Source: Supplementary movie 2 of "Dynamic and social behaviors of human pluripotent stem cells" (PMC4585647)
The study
The authors use non-invasive time-lapse imaging to follow human pluripotent stem cells in culture, measuring features such as movement, division and survival, and ask whether these can be used to predict cell state and fate.

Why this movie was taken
It is one of a set comparing three plating densities (150,000, 15,000 and 1,500 cells/cm2). This one is the middle density, 15,000 cells/cm2. Human embryonic stem cells were separated into single cells, plated on matrigel-coated plates and imaged in mTeSR1 growth medium (no differentiation treatment) in a Nikon Biostation at 37 °C and 5% CO2. The line used here (H1 or H9) is not stated. The text says cells in these experiments were labelled with CDy1, a dye for pluripotent cells, but the frames supplied are greyscale transmitted-light images with no colour channel. Single panel, one field of view. One frame every 10 min; the printed clock runs from 0 to 1240 min. No scale bar.

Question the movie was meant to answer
How do single human embryonic stem cells plated at this density behave over time, in their shape, movement, division, survival and position relative to other cells?

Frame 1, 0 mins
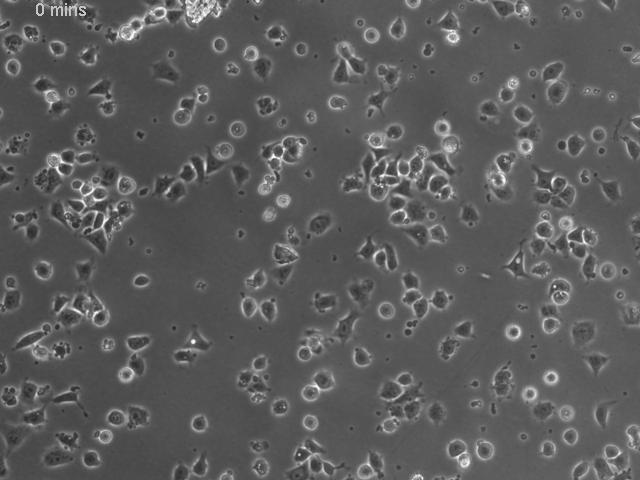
Human embryonic stem cells are epithelial cells that normally live in tight colonies, where E-cadherin junctions join neighbours and integrins anchor them to laminin-rich matrix such as matrigel. Work elsewhere shows that separating them removes the junctional restraint on Rho/ROCK signalling, so actomyosin over-contracts, the membrane blebs and many cells die; survivors must attach, spread and regain neighbours. At this middle density a cell can probably reach others by short migration, so the movie tests whether contact, movement, division or death dominates, and whether groups form by cells meeting or by cells dividing.

At clock zero the population is already mixed. Some cells have gripped the matrix and flattened into dark, angular or spindle shapes with pointed protrusions, so attachment evidently began before filming. Others remain round and phase-bright, which fits unattached, dying or mitotic cells, and one frame cannot separate these. Several have knobbly, blebbed outlines beside small fragments, suggesting contractile stress or apoptosis after dissociation. Many cells are single or paired, but a few groups of roughly ten to twenty or more already touch along shared borders, as in the close-up. These groups could be incompletely separated clumps or early reaggregation; with growth medium for only a short time, clonal division is probably the lesser source.

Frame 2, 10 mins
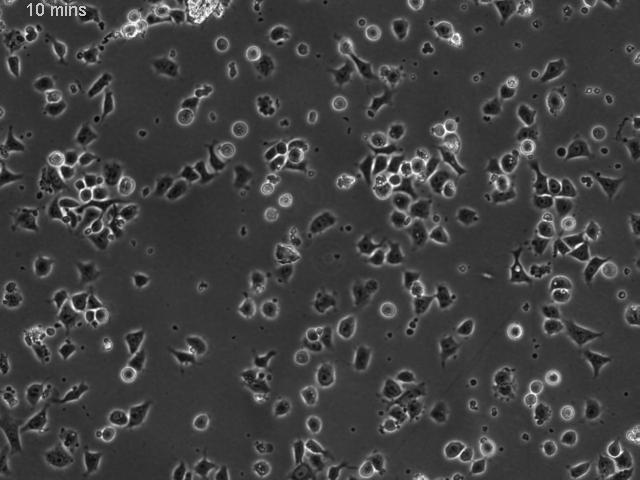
The attached cells are remodelling quickly, and over ten minutes the main activity is spreading and local contact rather than long-distance travel. Many singles and pairs become more angular and extend points; because the whole image also dimmed, shape is the evidence here, not darkness. Integrin adhesions, with Rac-driven actin at the edges, are probably pulling these cells flat. In the small four- to five-cell group at right in the close-up, rounded neighbours broaden and meet along straighter borders, suggesting that tension is balanced across shared contacts, probably cadherin junctions. Below the large group, a spreading cell now reaches a neighbour through a narrow bridge, so contacts can form by protrusion alone.

Fates diverge locally: a knobbly cell beside the large group becomes rounder, brighter and separate, suggesting lost adhesion and possibly death. Two smooth, bright spheres, one just above that group and one in the lower right of the field, are each replaced by two smaller round cells pressed together. This is most likely cytokinesis, so some of the round cells at the start were in mitosis rather than unattached or dying.

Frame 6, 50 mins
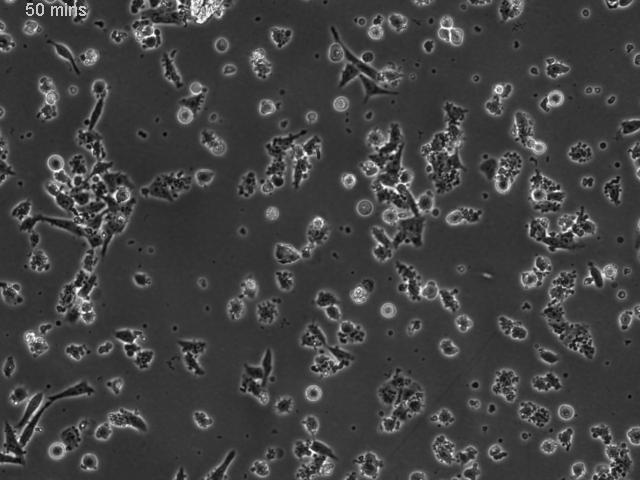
The population passes from spreading into collapse. Smooth, flattened cell area is greatest at 20–30 min, when isolated cells and small groups stretch into spindles and meet tip to tip, and the cells below the large group line up as a chain. Scattered cells are meanwhile starting to bleb, and the flattened area has already fallen by about a quarter at 40 min. Between 40 and 50 min about half of what remains is lost, as most spread cells across the field retract and become covered in blebs, including many in groups, so new contacts gave little reliable protection.

Such a steep, field-wide switch suggests a shared trigger, perhaps a medium change or loss of a ROCK inhibitor, though neither is documented here. Actomyosin hypercontraction, squeezing membrane off its cortex, is the likely mechanism. Most blebs are dark, as in the myosin-dependent blebbing of healthy, freshly plated human embryonic stem cells, whereas apoptotic blebs there look bright and retract slowly (PMC6414319), so this is not proof of death. Spindle cells near the top and lower left stay smooth and extended, so sensitivity varies.

A bright sphere in the lower right of the field divides by 20 min and both daughters bleb by 30. The pair that split nearby at 10 min instead flattens into two pointed cells joined by a thin bridge at 20 min, before one of them blebs at 30.

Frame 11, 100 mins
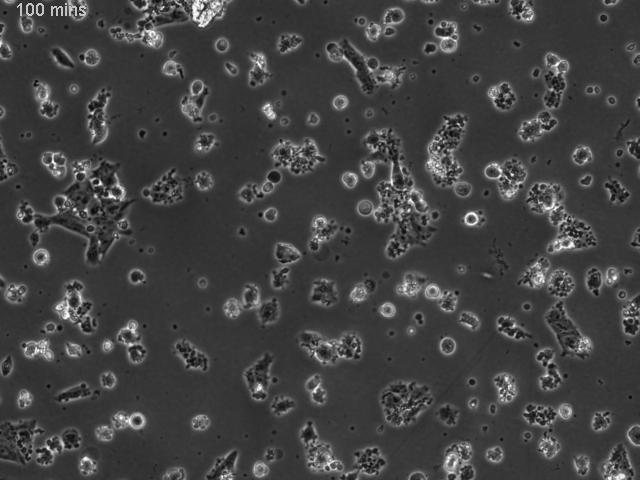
Contraction now dominates the population: most cells stay blebbed for the whole 50 minutes without bursting or visibly recovering their spread shape. Sustained actomyosin tension probably keeps tearing membrane from the cortex, although persistence alone cannot separate stressed cells from those entering apoptosis. The smooth spindles were delayed rather than resistant: the branched cells near the top pull in their arms from about 70 min, while those at lower left stay extended until 90 min, then part and shorten abruptly.

Adhesion partly survives. Neighbouring blebbed clusters near the centre draw together into compact clumps, so cell-cell links, probably cadherin-based, may be transmitting contractile force. The large group at left sheds its lower chain but keeps smooth, anchored extensions and a flatter interior, so larger groups may resist better.

The cell cycle continues through the contraction: a smooth bright sphere at lower left becomes a pair by 60 min and another near the upper right by 80, most likely by cytokinesis. In the close-up, one elongated cell also becomes round and very bright by 90 min; mitotic rounding or detachment would both fit, and no division has followed.

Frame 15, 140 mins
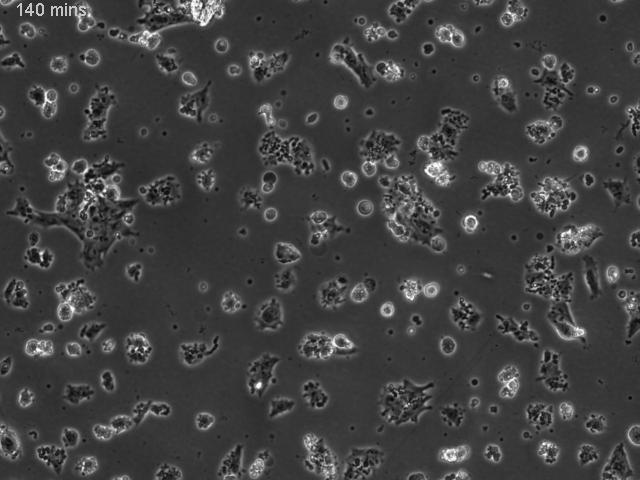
The block on spreading is starting to lift: some cells now recover from blebbing, so for them contraction was a reversible stress state rather than the start of death. At the right of the close-up, a knobbly cell flattens into a smooth, pointed form by 120 min and stays spread. Its lower neighbour extends, blebs again, then elongates smoothly by 140 min. Such switching suggests Rac-driven protrusion and adhesion competing with Rho/ROCK contractility. The group near the bottom centre also regains pointed edges, though most cells remain blebbed.

Contacts are being rearranged. Two blebbed clusters in the close-up meet by 110 min and flatten together, and two small cells below left combine into one clump, so groups are growing by encounter. Meanwhile, the strands joining the two central clumps are lost, and bright, rounded cells separate from a nearby group, possibly dying.

Below the large left group, a smooth bright sphere becomes two touching round cells by 120 min and both bleb by 130, most likely cytokinesis followed by renewed contraction. The isolated bright round cell instead becomes lobed at 110 min but is single again afterward, which favours transient blebbing over completed division, although failed cytokinesis remains possible.

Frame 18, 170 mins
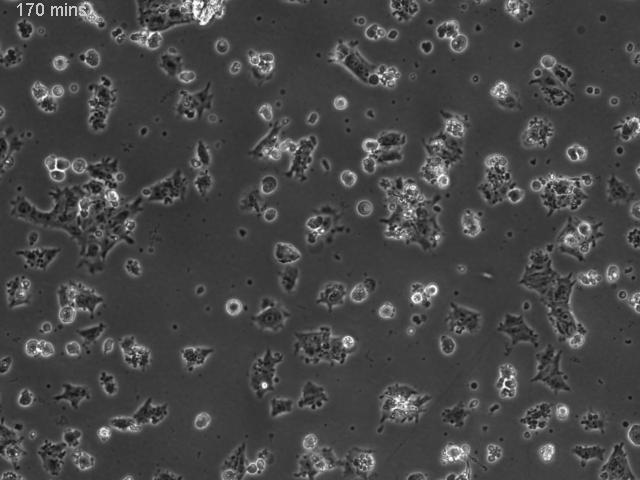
Recovery from contraction is now spreading through the population: many blebbed singles and groups flatten and regain angular, pointed edges, clearest from 160 min. The large blebbed cluster at the lower right of the close-up becomes a smooth sheet, linked to the elongated cells below it. Rac-driven protrusion and renewed integrin adhesion are probably winning over Rho/ROCK tension, but not in step: the smooth spindle beside this cluster rounds and blebs by 160 min, and the spread bottom-centre group draws in toward a bright, heaped middle. The cells may therefore be cycling between states.

Spreading also rearranges contacts. The bright cells below the upper group in the close-up join it, so separation was not a reliable sign of death, while a central clump stretches into two parts joined by rounded cells.

One round cell at the right of the close-up becomes a cleft pair at 170 min, probably cytokinesis. The isolated bright cell instead lobes, broadens and blebs as one cell, again arguing against completed division.

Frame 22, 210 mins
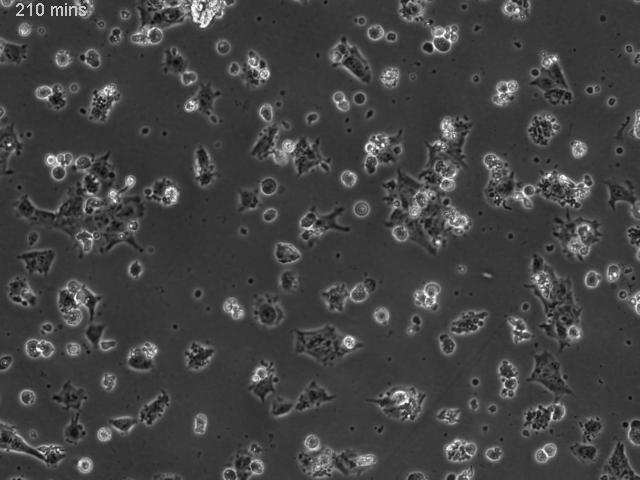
Spread cells are now building groups by reaching out, although single cells still switch individually between spreading and blebbing. In the close-up, the large central clump flattens into an angular sheet, sends an arm toward an isolated blebbed cell by 190 min, touches it at 200 and has it at its margin by 210. Protrusion followed by actomyosin pulling on new, probably cadherin-based, contacts would explain this quick capture. Two blebbed clusters nearby also become bridged by small bright cells.

Contraction persists elsewhere: the top of the lower-right sheet blebs and heaps up while its remainder stays flat, so stress can stay local within a connected group. Two separate spread cells also collapse, at about 180 and 200 min, and the large left group loses its side arm.

Outside the close-up, two smooth round cells become pairs, one by about 190 min and the other, already blebbed, by 210, most likely through cytokinesis. Not every cleft lasts: the pair that formed at 170 min blebs at 180 and is one round body again by 200, so its cytokinesis may have failed or its daughters may lie stacked.

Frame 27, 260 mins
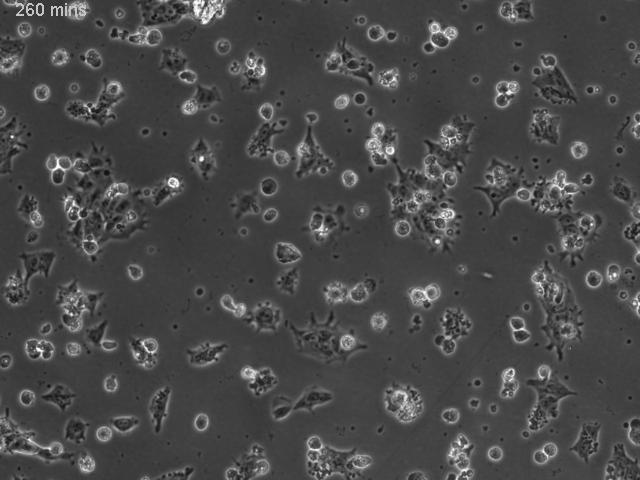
Neighbouring clusters are now linking up as spreading continues, though the contractile state still claims individual cells. In the close-up, a blebbed cluster right of the large central group flattens from 220 min and is star-shaped by 250, touching the still-blebbed cluster beside it through a round cell. The central group also extends a thin arm to the small cluster at its upper left. Near the lower right, a spread cell joins a blebbed clump by 240. Rac-driven protrusion, then probably cadherin adhesion, would explain these joins. The earlier captured cell stays attached, so that contact is durable.

Contraction still undoes some gains: an elongated cell briefly sharpens, then blebs from 230; the bottom-centre group draws into a blebbed mound; and the large left group loses its left-hand cell.

One isolated round cell, unchanged up to 220 min, dims within ten minutes to a pale ghost with a bright speck and stays that way to 260. Loss of phase contrast suggests membrane rupture, the clearest candidate death so far, and it occurs without blebbing in view.

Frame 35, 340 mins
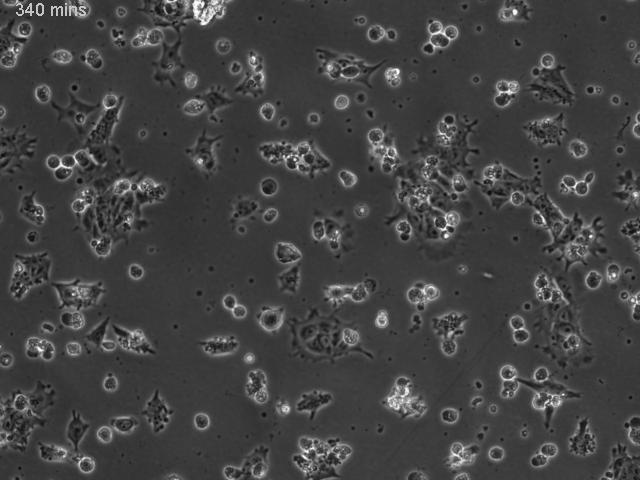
Clusters are now fusing into larger groups, because more cells hold the spread state long enough to close gaps. Right of the large central group, the still-blebbed cluster merges with the one below it by about 300 min, then flattens and joins the star-shaped cluster, forming one continuous band by 340 while several round cells are left behind above it. The large left group takes in its right-hand neighbour, and two clumps near the top centre meet by about 310. Established sheets thin too: the captured cell's group and the lower-right sheet flatten, and the large central group pushes out a faint, broad fringe, probably Rac-driven lamellipodia backed by renewed integrin adhesion.

Contraction remains local: the two joined top-centre clumps are blebbed at 340, and the bottom-centre mound stays contracted. Some isolated cells fare worse. One knobbly round cell shrinks to a small bright body by 330, and one of two paired spread cells collapses to a bright remnant, both consistent with apoptosis. The earlier ghost never recovers, supporting its death.

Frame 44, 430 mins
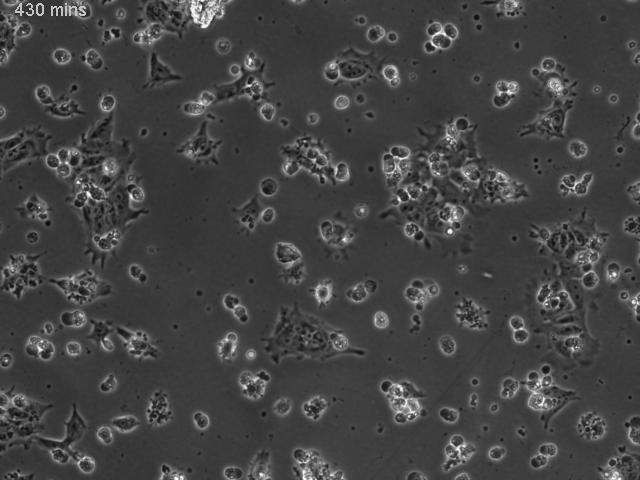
Neighbouring groups are now pulling against one another, so aggregation includes breakage and exchange as well as fusion. The band right of the large central group thins by 360 min and splits by 370; its upper part reaches toward the central group from 380 and is drawn against it by 430, while its lower part retracts to the right-hand group. That band was therefore not a lasting fusion. Actomyosin tension probably parted its weakest link, then hauled cells toward better-anchored contacts.

Other joins hold. The central-lower sheet takes in the spread cell at its upper left between 380 and 400 min and stays flat, and two clumps near the top link through a spread bridge. Many singles and small clusters instead contract and bleb, supporting the idea that larger groups often stabilise spreading, although the joined top-centre clumps also bleb.

One small bright body near the lower centre becomes a pale round ghost by 360 and persists, possibly secondary lysis of a dead cell.

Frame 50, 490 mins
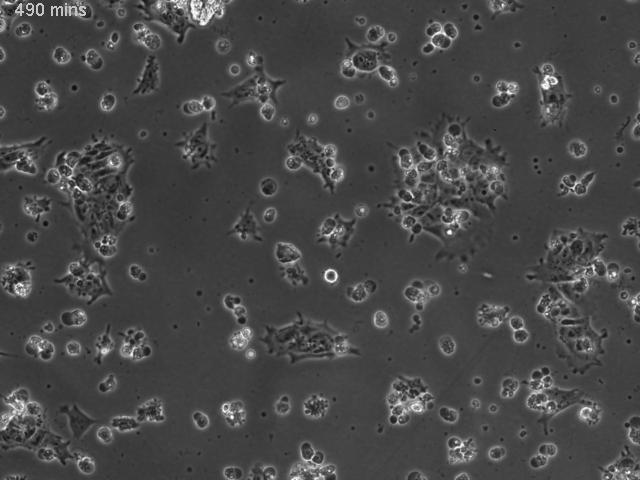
The large groups are consolidating while small units keep cycling between spreading and collapse. The upper part of the broken band, drawn against the central group earlier, is now absorbed: its pointed lobe flattens from about 460 min and the group takes on a rounded, spiky outline. Shared contacts, probably cadherin-based, may let tension even out across the group, while protrusions anchor its margin. The large left group also compacts, withdrawing its upper and side extensions.

In the close-up, a pointed cluster collapses into blebs by 460, while a knobbly neighbour sends out points around 470 and blebs again by 490. These reversals within tens of minutes strengthen the idea of switching between Rac-driven and Rho/ROCK-driven states. The cluster below the left group reaches toward it, then respreads as a star.

At lower right, a spread group extends to a blebbed cell, but the near-top bridge appears to release its left clump. One knobbly cell near the centre becomes a small, smooth, bright sphere by 490; apoptotic shrinkage or mitotic rounding would fit.

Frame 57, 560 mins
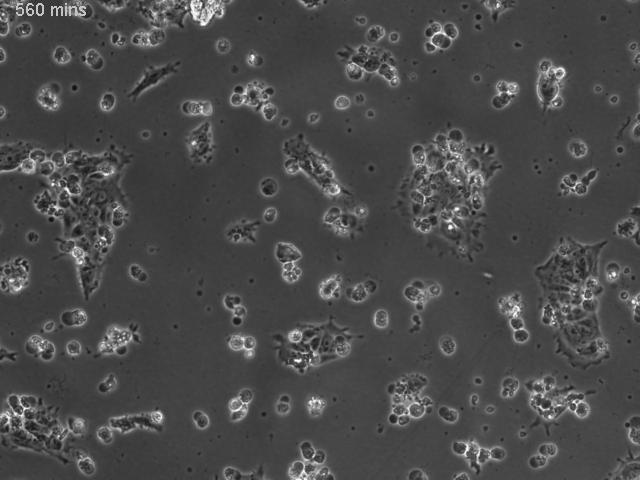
The large groups are growing by recruiting neighbours, while contraction still erupts within and around them. The star-shaped cluster below the left group rounds up, touches it by 510 min and is joined by 520; it then stretches into the group's tapered tail, and a blebbed cluster at the group's side is drawn in by 560. Probably cadherin contacts let the recruits share tension and respread. The two right-hand groups also flatten into a smoother continuous sheet.

Joining does not guarantee spreading: the pointed and knobbly clusters link by a strand at 500, then haul together into a blebbed clump. The central group compacts, and the lower-central sheet blebs at one end by 560 while the other stays flat, again suggesting local actomyosin control.

The bright central sphere persists about an hour, then enlarges and blebs by 560, so apoptotic shrinkage now looks less likely; mitotic exit would fit, though distinct daughters are not resolved. Beside the bottom-left group, a spread cell blebs, briefly elongates, then rounds by 540, its fate unclear.

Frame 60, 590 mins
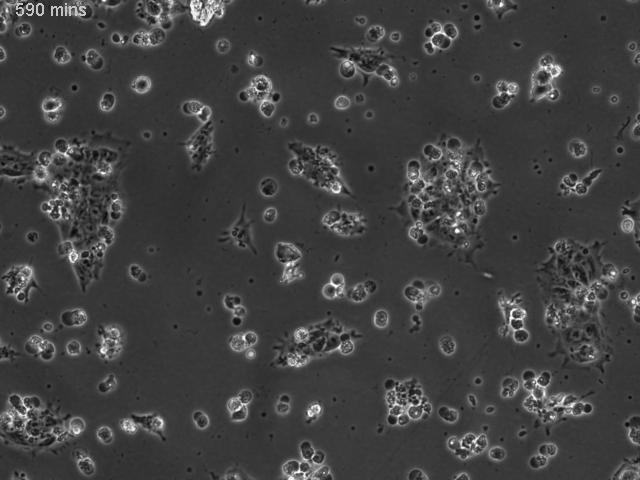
The cells keep switching between spreading and contraction, and some may now be entering mitosis. The isolated spindle above the large left group stays flat until 580 min, then within ten minutes becomes a smooth, bright sphere. Almost free of blebs, this looks more like mitotic rounding, in which adhesions disassemble and the cortex tightens evenly, than the stress response, but only a later split would prove it. The cell that had rounded beside the bottom-left group is likewise a smooth, very bright sphere at 580. At lower right, by contrast, a blebbed clump beside a pair of round cells resolves by 590 into one round cell, lined up with the pair, and a narrow, spiky remnant, so division is not shown there.

Recovery is clear elsewhere: the top-centre clumps flatten and extend long points, and the small star-shaped cluster sends out fine arms. In the close-up, the rounded cluster left of the central group spreads and by 580 covers its small bright neighbour, which is the ghost left by the cell that lysed earlier; living cells may be overgrowing or engulfing the remains. These changes support reversible Rho/ROCK-driven contraction. Conversely, the spread cell at upper right heaps up, the right-hand sheet roughens, and a blebbed cell near the bottom centre shrinks to a bright body, possibly apoptotic.

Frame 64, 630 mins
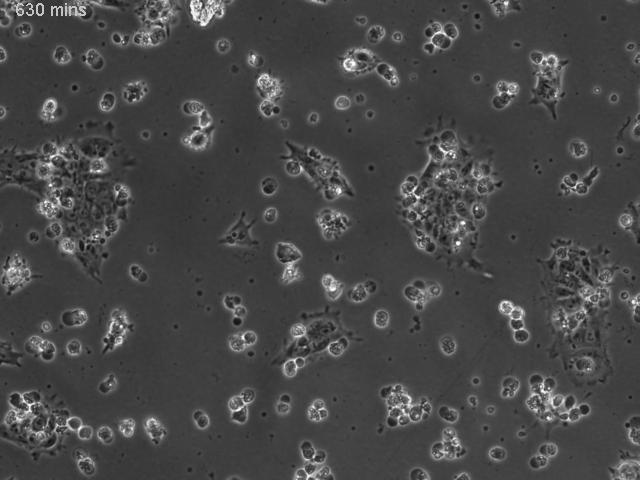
Large groups keep spreading while small units keep collapsing, and division is now directly supported. The lower-central group thins into a broad sheet, and the large left and central groups push out fringes, probably through Rac-driven protrusion. The central group also pulls a straight margin taut between rounded cells, suggesting that contractile force is shared across its junctions.

In contrast, the spread top-centre group pulls in its points by 600 min and is heaped by 630. The cluster right of the large left group rounds up brightly by 620, and the lower-right group reverts to round cells. The upper-right clump does the reverse, flattening into pointed edges.

The spindle that became a sphere is a smooth sphere at 600, is pinched into a dumbbell at 610 and is blebbed by 620. A cleavage furrow at the right moment makes this cytokinesis, so the rounding was mitotic, although the blebs soon hide the border between the daughters. The bright sphere beside the bottom-left group splits into two smooth round cells by 600, which stay paired to 630. The shrunken bottom-centre body re-expands into several lobes, so my reading of apoptotic shrinkage is weakened, although fragmentation remains possible.

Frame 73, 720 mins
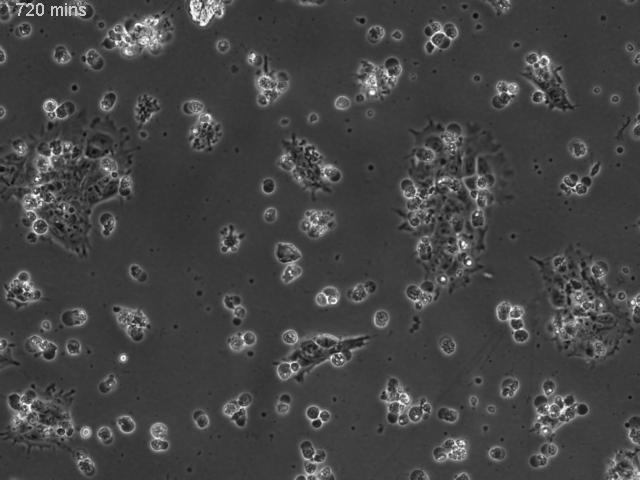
Cells inside the spread groups are now pulling away from one another, and at one margin this opens a real gap. In the large left group, neighbours draw back from a rounded cell by 680 min, bare substrate surrounds that cell by 690–700, and the edge settles into a smooth concave notch by 720, leaving it outside. The taut arcs bordering the opening suggest actomyosin pulling between remaining anchors. In the central group, several cells become outlined by straight, bright borders from about 680–690, but their interiors are darker than bare substrate, so they are thickened cells with sharpened edges rather than holes. The group keeps its broad fringe, so cells adhere and protrude at the margin while tension rises within.

Smaller units still switch: the star-shaped cell collapses into blebs by 650–660 and stays so, the pointed central cluster follows by 720, while the lower-central group stretches into a spindle and the upper-right clump blebs at 660, then re-extends.

Above-right of the left group, a bright round cell becomes a cleft pair at 660 and blebs by 680, most likely cytokinesis. A blebbed cluster below sheds a small bright body by 660 that stays inert, probably a dying cell.

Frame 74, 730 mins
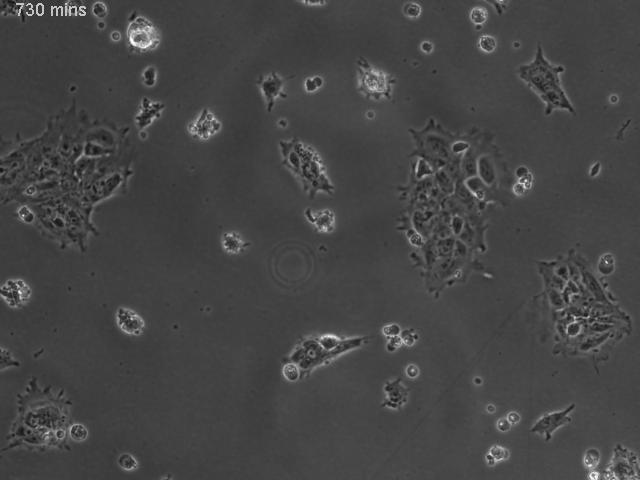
The population has been sorted by adhesion: within one ten-minute step, most round singles, pairs and small chains vanish across the whole field and the area covered by cells falls by about half, while spread groups and many blebbed clusters keep their places. Such a simultaneous loss is far too abrupt for migration or death, and is best explained by fluid flow, probably an undocumented medium change, lifting cells that lack strong integrin anchorage.

The large groups lose the round cells perched on them, exposing flat, tightly apposed cells, among them some darker, thicker ones outlined by sharp bright borders. Survival of these sheets supports the idea that shared junctions and broad matrix contact secure cells together. Blebbing itself does not mean weak attachment, since several blebbed clusters hold on. At lower right, a clump loses its round cells and leaves a flat spindle; the bottom-centre cluster becomes spiky.

My earlier notes therefore probably counted many loosely held round cells as group members; their disappearance does not show that they were dead.

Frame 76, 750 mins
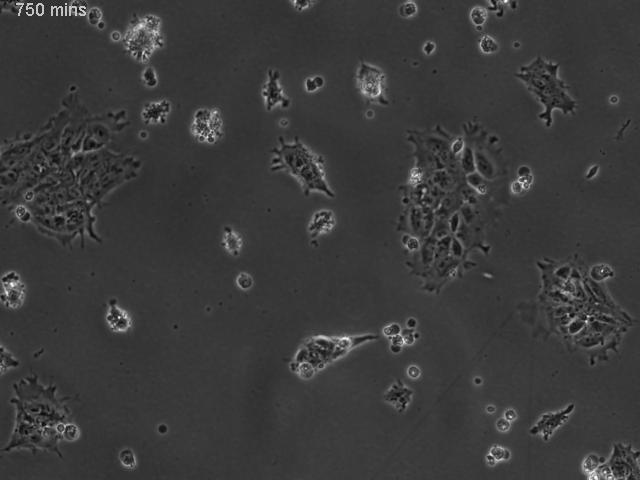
Cells that kept their grip now carry on much as before, and the flow explanation gains support: a blurred ring, probably a cell floating above focus, is gone by 740 min, while a sharp round cell appears nearby, consistent with settling from suspension. No field-wide contraction follows, so fluid exchange alone is a weaker explanation for the blebbing wave at 50 min, unless the cells were more sensitive then or the medium differed.

Individual units still switch. The central pointed cluster loses much of its blebbing and flattens, putting out stubby protrusions, probably by Rac-driven actin assembly. Its upper-left neighbour raises a point at 740, then rounds into blebs by 750, and the lower-right spindle turns knobbly, suggesting renewed Rho/ROCK tension.

In the large right-of-centre group, a dark, sharply bordered triangular cell at the left margin gives way to a bright, blebbed one by 740; local contraction of that cell is the simplest reading, though a settling cell could look alike. The large left group extends a tapered lobe above its notch, so its margin remains mobile.

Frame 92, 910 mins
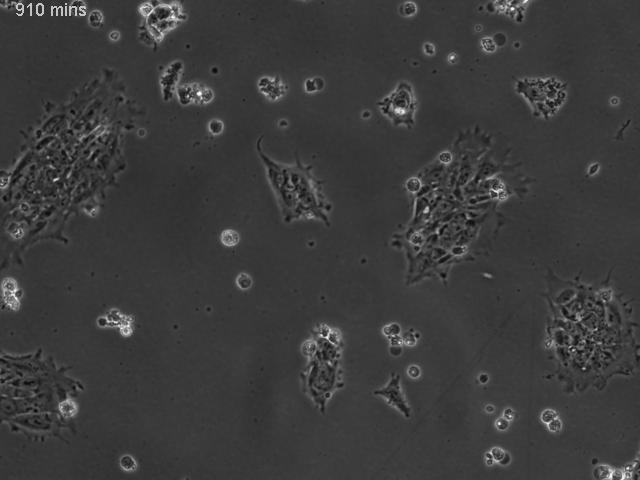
The large groups are now smoothing and realigning: the left group's notch straightens into a nearly continuous margin by about 800–830 min, and the dark, bright-bordered cells of the right-of-centre group flatten and blend with their neighbours by about 860. Cells in both groups look more elongated and aligned, so the loosening at 720 min was reversible; protrusion and renewed cadherin contacts probably restored the sheet.

The groups also recruit. The central group touches its blebbed lower neighbour by 800, incorporates it by 860 and has a long tail by 910. A cluster of round cells standing just off the right-of-centre group starts moving toward it by 880 and is against its margin by 900, so even unspread cells can be hauled in.

Division is unusually clear above the central group: a knobbly cell is a smooth sphere from 850 to 870, two cells at 880 and a blebbed clump by 890. Post-mitotic blebbing therefore need not mean death. The lower-right spindle is a blebbed ball by 810 and slowly separates into two by 910; without a smooth mitotic sphere, two cells parting is as likely as cytokinesis.

Contraction still cycles: the lower-central group heaps up by 760, respreads and roughens again by 910. The blebbed cell below-left of the central group breaks into three round lobes at 810, gathers into one by 840 and does not respread, so its viability is uncertain.

